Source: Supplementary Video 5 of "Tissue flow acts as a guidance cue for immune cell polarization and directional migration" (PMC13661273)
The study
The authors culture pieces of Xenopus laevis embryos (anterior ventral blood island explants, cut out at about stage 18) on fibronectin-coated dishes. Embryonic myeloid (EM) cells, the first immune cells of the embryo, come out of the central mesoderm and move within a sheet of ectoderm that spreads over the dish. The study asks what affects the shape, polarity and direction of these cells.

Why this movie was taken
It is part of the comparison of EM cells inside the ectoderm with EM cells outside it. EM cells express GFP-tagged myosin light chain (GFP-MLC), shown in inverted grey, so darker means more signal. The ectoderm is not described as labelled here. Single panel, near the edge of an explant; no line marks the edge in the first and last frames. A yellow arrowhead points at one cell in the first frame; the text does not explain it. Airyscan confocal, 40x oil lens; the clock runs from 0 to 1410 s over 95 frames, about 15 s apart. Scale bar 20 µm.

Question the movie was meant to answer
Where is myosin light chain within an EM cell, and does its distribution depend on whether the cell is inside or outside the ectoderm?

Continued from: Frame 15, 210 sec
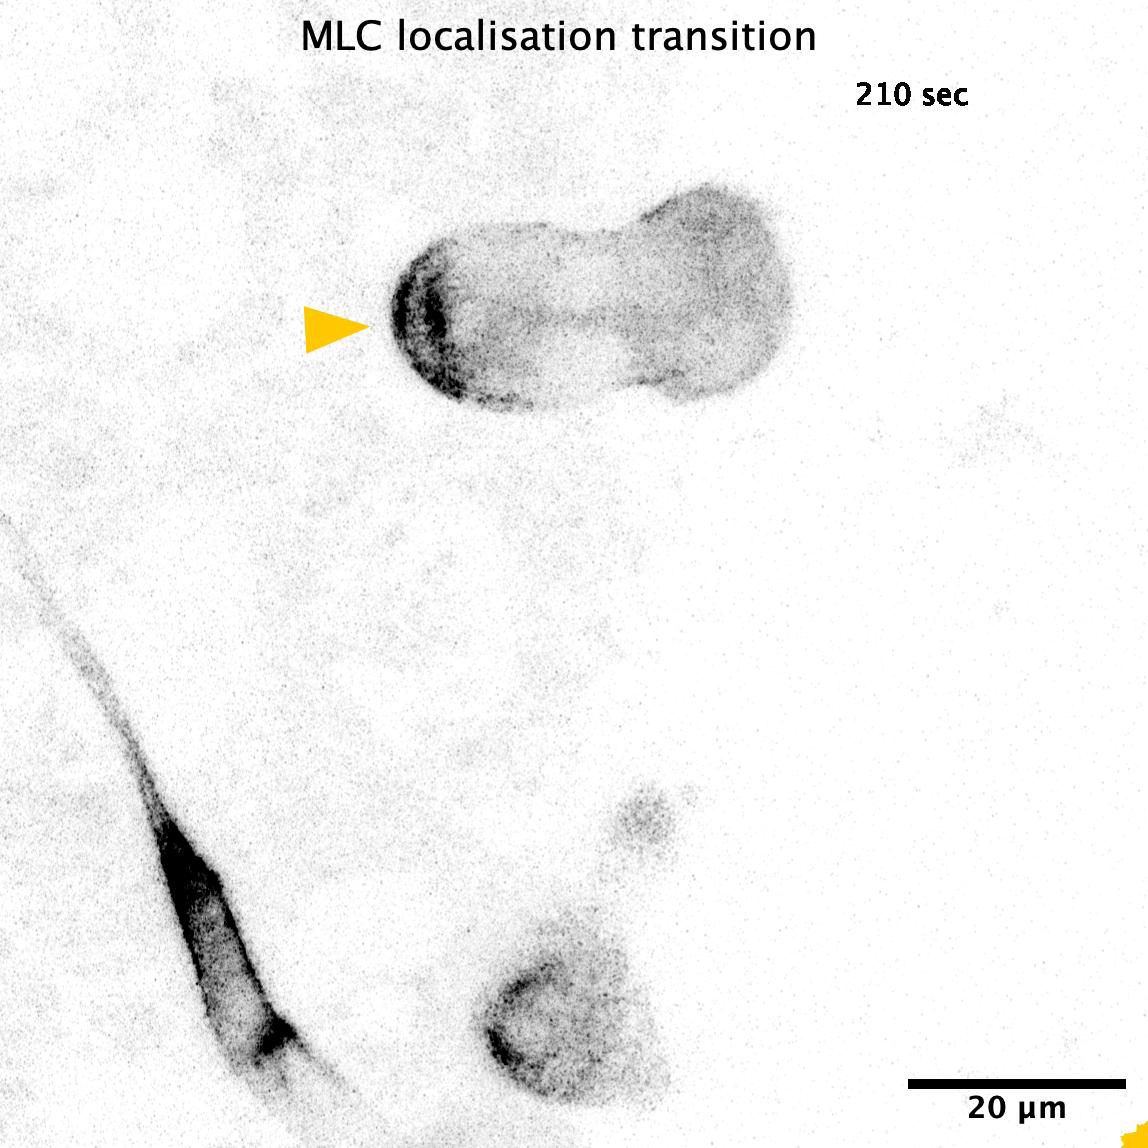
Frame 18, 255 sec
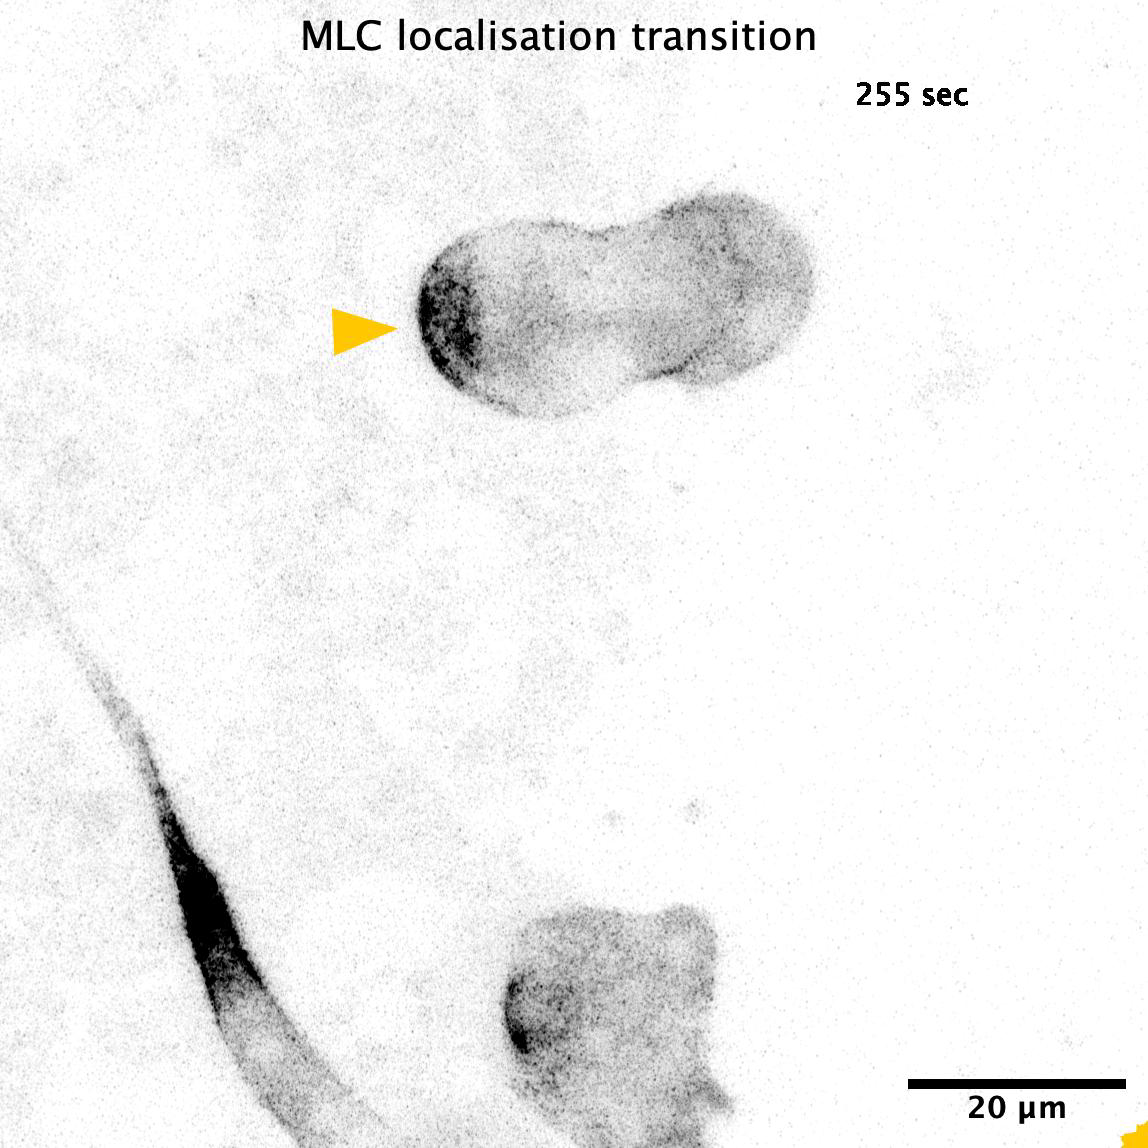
The marked cell now moves as one unit: its back advances about 2.4 µm and its tip about 2 µm, so shortening has nearly stopped. The two rear arcs merge into one dense, grainy MLC cap as the covering on one rear corner thins, probably because actomyosin is consolidating behind the front. Outside the ectoderm, the head briefly turns angular, then rounds again. A faint MLC line at the neck now runs obliquely into the head, perhaps cortex folded at the squeeze point, while the leading edge stays band-free.

The longer neighbour loses its front flank patch within 30 s, and MLC fills its tapering rear behind a smooth, MLC-poor body, a clearer front-rear divide.

The third cell's faint spot was probably the tip of a lobe largely out of focus, since a broad MLC-poor lobe appears there within 15 s. As the lobe withdraws about 11 µm in 30 s, the MLC arc closes into a ring, then shrinks to an ectoderm-facing crescent, while the cell widens toward the dish.

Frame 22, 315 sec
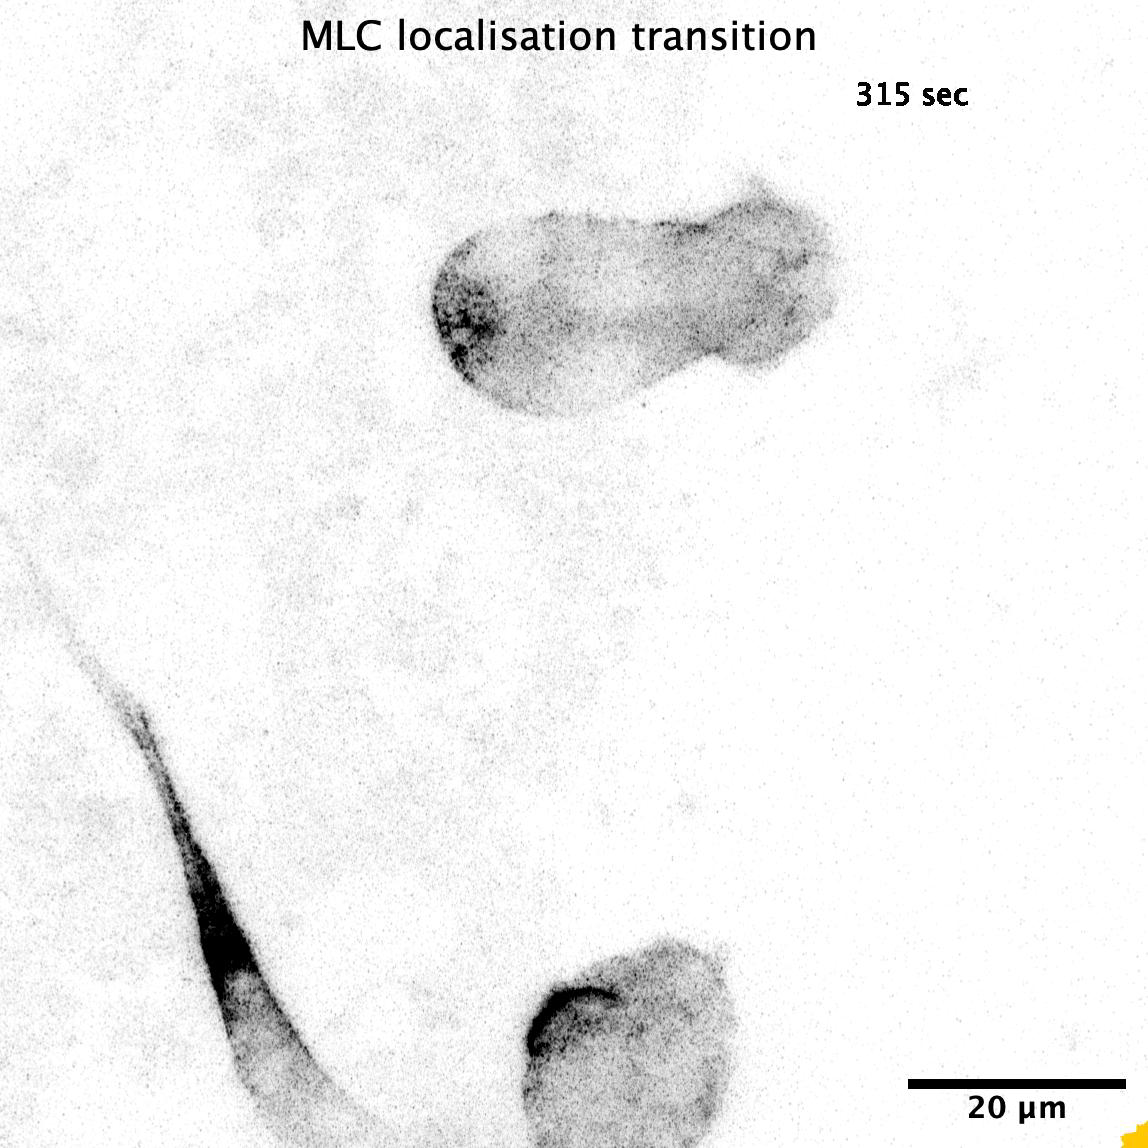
The marked cell no longer shortens. Its back advances about 1.5 µm and its tip about 2 µm in 60 s, while the rear myosin thins. The dense MLC cap gathers into a central clump within 30 s, then breaks into scattered foci, so contraction may be easing or the network may be turning over.

The front becomes more active outside the ectoderm: its smooth outline turns angular and ruffled. By 300 s a fine MLC line lies inside one front corner, behind an MLC-poor margin, then breaks up. It could be old cortex left behind by a bleb, or a fold at a ruffle's base. The neck shifts 5-7 µm toward the tip, outpacing the cell, so it is not a fixed squeeze point.

The longer neighbour keeps advancing its narrowing, MLC-filled rear.

The third cell disperses its crescent, rounds up under a thin MLC rim, then thickens an ectoderm-facing arc by 300 s. An MLC-poor bulge now extends past the arc's end, probably another bleb.

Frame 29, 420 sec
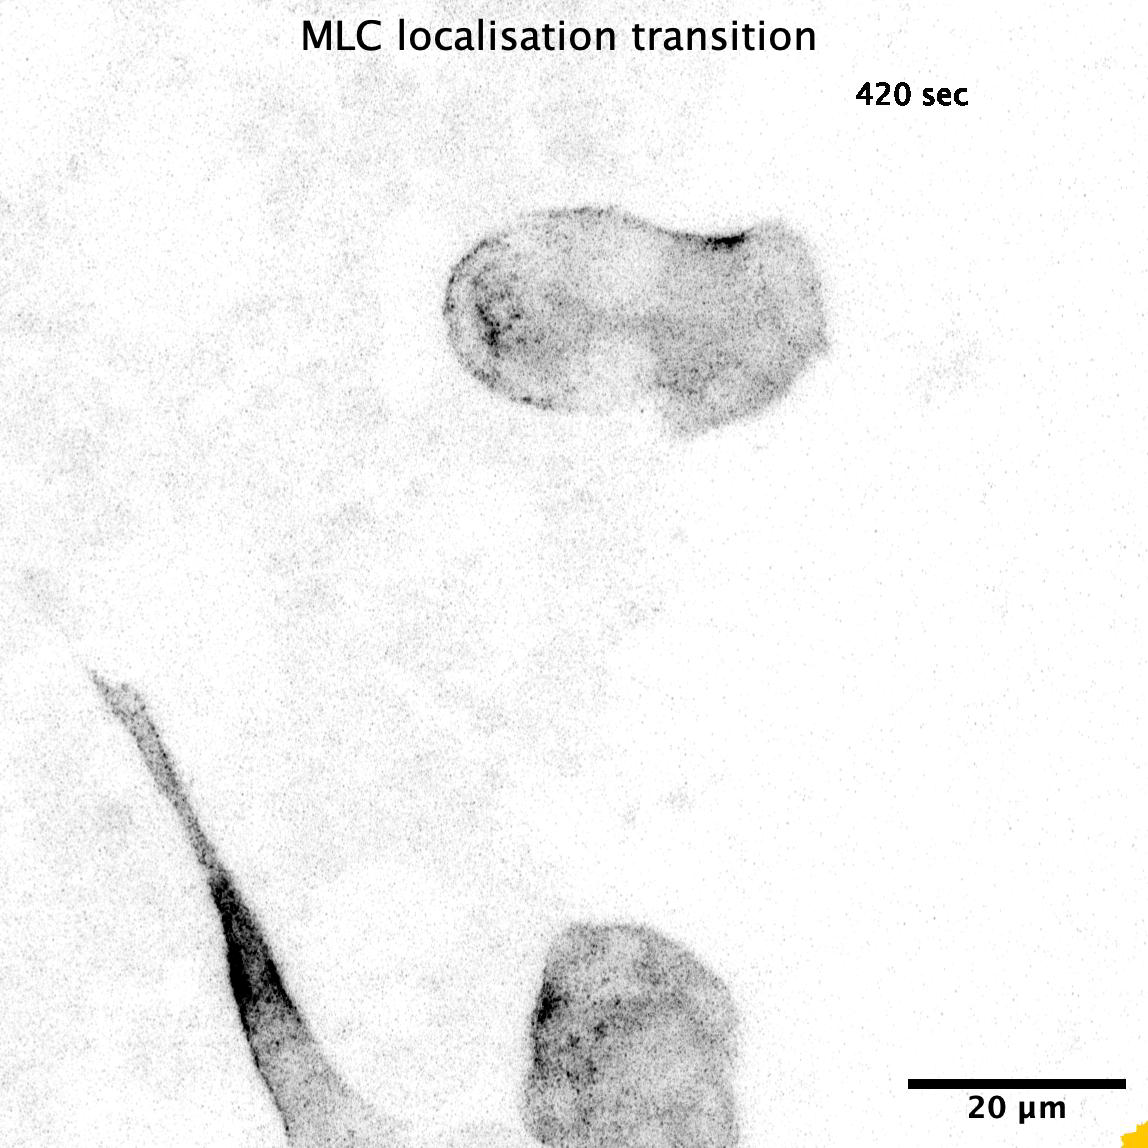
The marked cell stops gaining ground and steers its front instead. In 105 s its back advances only about 1 µm while the tip slips back slightly. Outside the ectoderm, the head first leans to one side, then extends its other corner about 5 µm, and the first corner withdraws 3-4 µm after 390 s. A short, dense MLC band appears on that withdrawing flank by 405 s and thickens by 420 s, so local contraction may be shutting that side down. Meanwhile, the rear clump fades to a thin outline with scattered foci inside, so myosin is no longer concentrated only at the back.

The longer neighbour loses about 15 µm of thin tail, almost all in the last 30 s, probably by detaching from an anchor. Its dense MLC zone moves about 4 µm toward the body and loosens.

The third cell's bulge is absorbed as the arc shrinks to an ectoderm-facing patch. A new pointed, MLC-poor protrusion then extends; MLC crosses its base at 405 s, and it retracts within 15 s. Its taper fits a bleb less well than the earlier rounded bulges did.

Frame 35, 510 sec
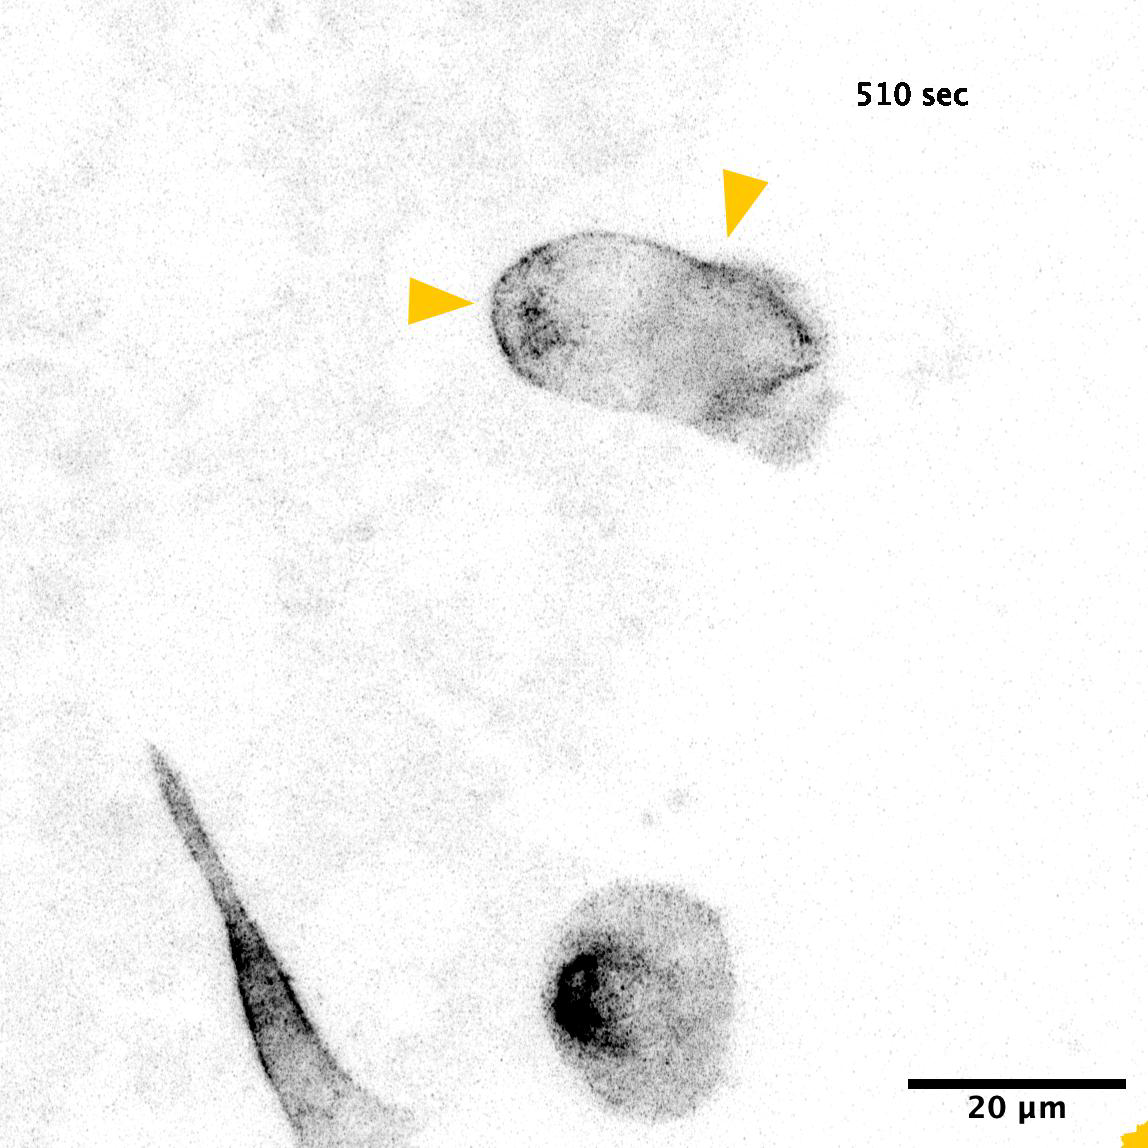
The marked cell now runs two myosin sites at once: one behind it in the ectoderm, one on the exposed flank. As MLC rebuilds along the rear, the back resumes its advance, about 4 µm mostly between 435 and 480 s, then stalls. The flank band lengthens along the withdrawing side, tapering the head toward its far corner and supporting local contraction. By 510 s, two MLC lines converge near the tip, with MLC-poor margins outside them and a lobe at the far corner. This sudden outgrowth probably means membrane has lifted off old cortex, though folds are possible. New arrowheads mark the rear and flank sites.

The longer neighbour retracts another 9 µm of tail while its MLC loosens into flank lines.

The third cell tightens its MLC from a kinked arc into a ring-like enclosure at 480 s, then a dense ectoderm-facing cap. Its dish-facing lobe extends and partly retracts, while a broad MLC-poor margin spreads along the border.

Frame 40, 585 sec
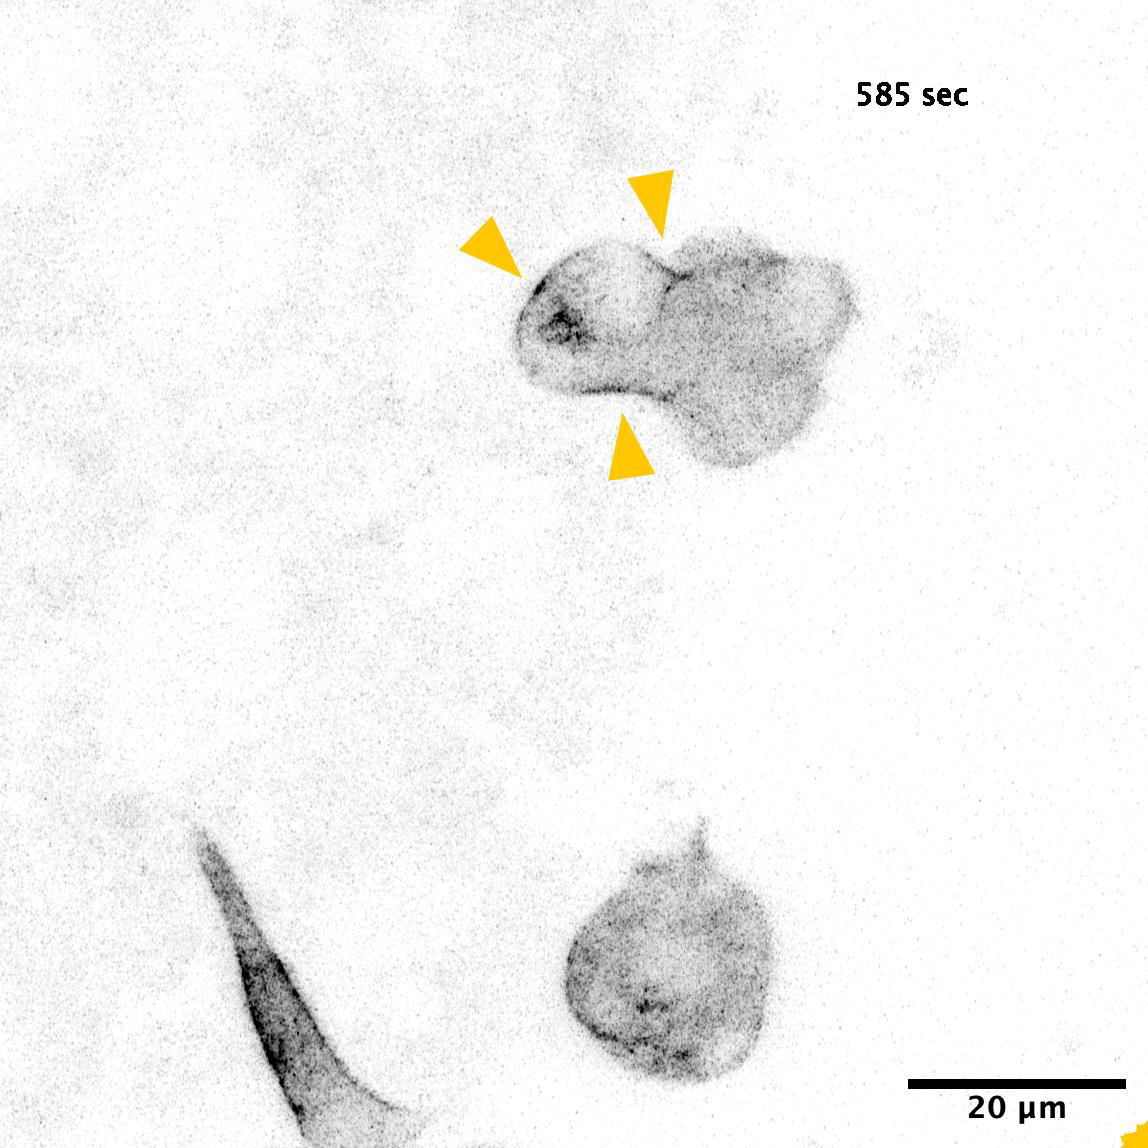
The marked cell now has myosin at three sites, and its front has re-spread. By 525 s the head balloons past the converging MLC lines, which break up by 540 s, leaving a spot at the neck. This fits membrane outgrowth followed by dismantling or rearward sweeping of the old cortex. The head reaches about 26 µm wide, including the flank that was retracting, so that contraction was only temporary.

Around the part still inside, a line appears on the other side of the neck by 555 s and persists, while the neck narrows from about 15 to 11 µm. Local contraction, squeezing by ectoderm, or both could tighten it. A band on the exposed flank at 570 s soon has membrane beyond it. The rear advances about 2 µm, keeping its cap and inner clump.

The longer neighbour withdraws another 8 µm of tail, mostly by 540 s.

The third cell's dense cap opens into an arc and disperses by 570 s as the cell rounds up, then a thin spike extends along the border. Even its strongest polarity was brief.

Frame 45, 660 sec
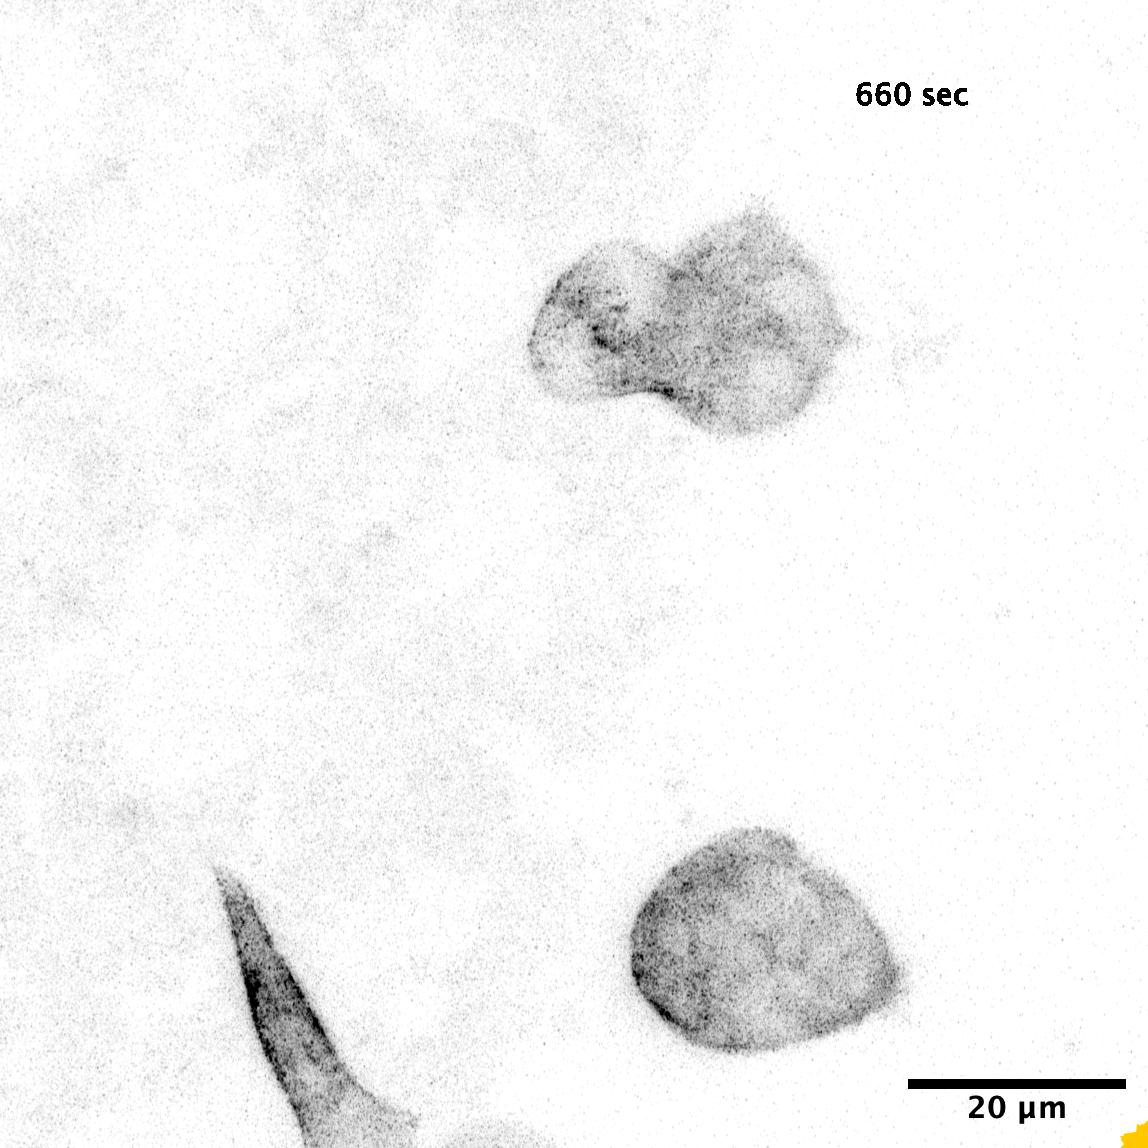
The third cell has turned its front toward the dish and, for once, its whole body follows. By 600 s its spike broadens into a tapered lobe along the border while MLC gathers on the ectoderm-facing flank. MLC then forms a dense mesh at 615 s, and most of the lobe's withdrawal follows by 630 s. An MLC arc now lies inside the ectoderm-facing edge with a pale margin outside it, perhaps a bleb or a tilted cortex. Over the interval the dish-facing front gains about 12 µm and the back about 6 µm, leaving a pointed front opposite a thinner MLC crescent. Its myosin keeps reorganising, but stays on the same side.

The marked cell nearly stalls: its back gains about 1 µm and its tip holds. The inner MLC clump spreads into foci reaching 3-4 µm nearer the neck as the rear cap fades, perhaps carried by contractile flow. The exposed-flank band concentrates at the neck, which stays about 11 µm wide, so myosin there is not narrowing it further. The head rounds up, then turns angular.

The longer neighbour withdraws another 4 µm of tail.

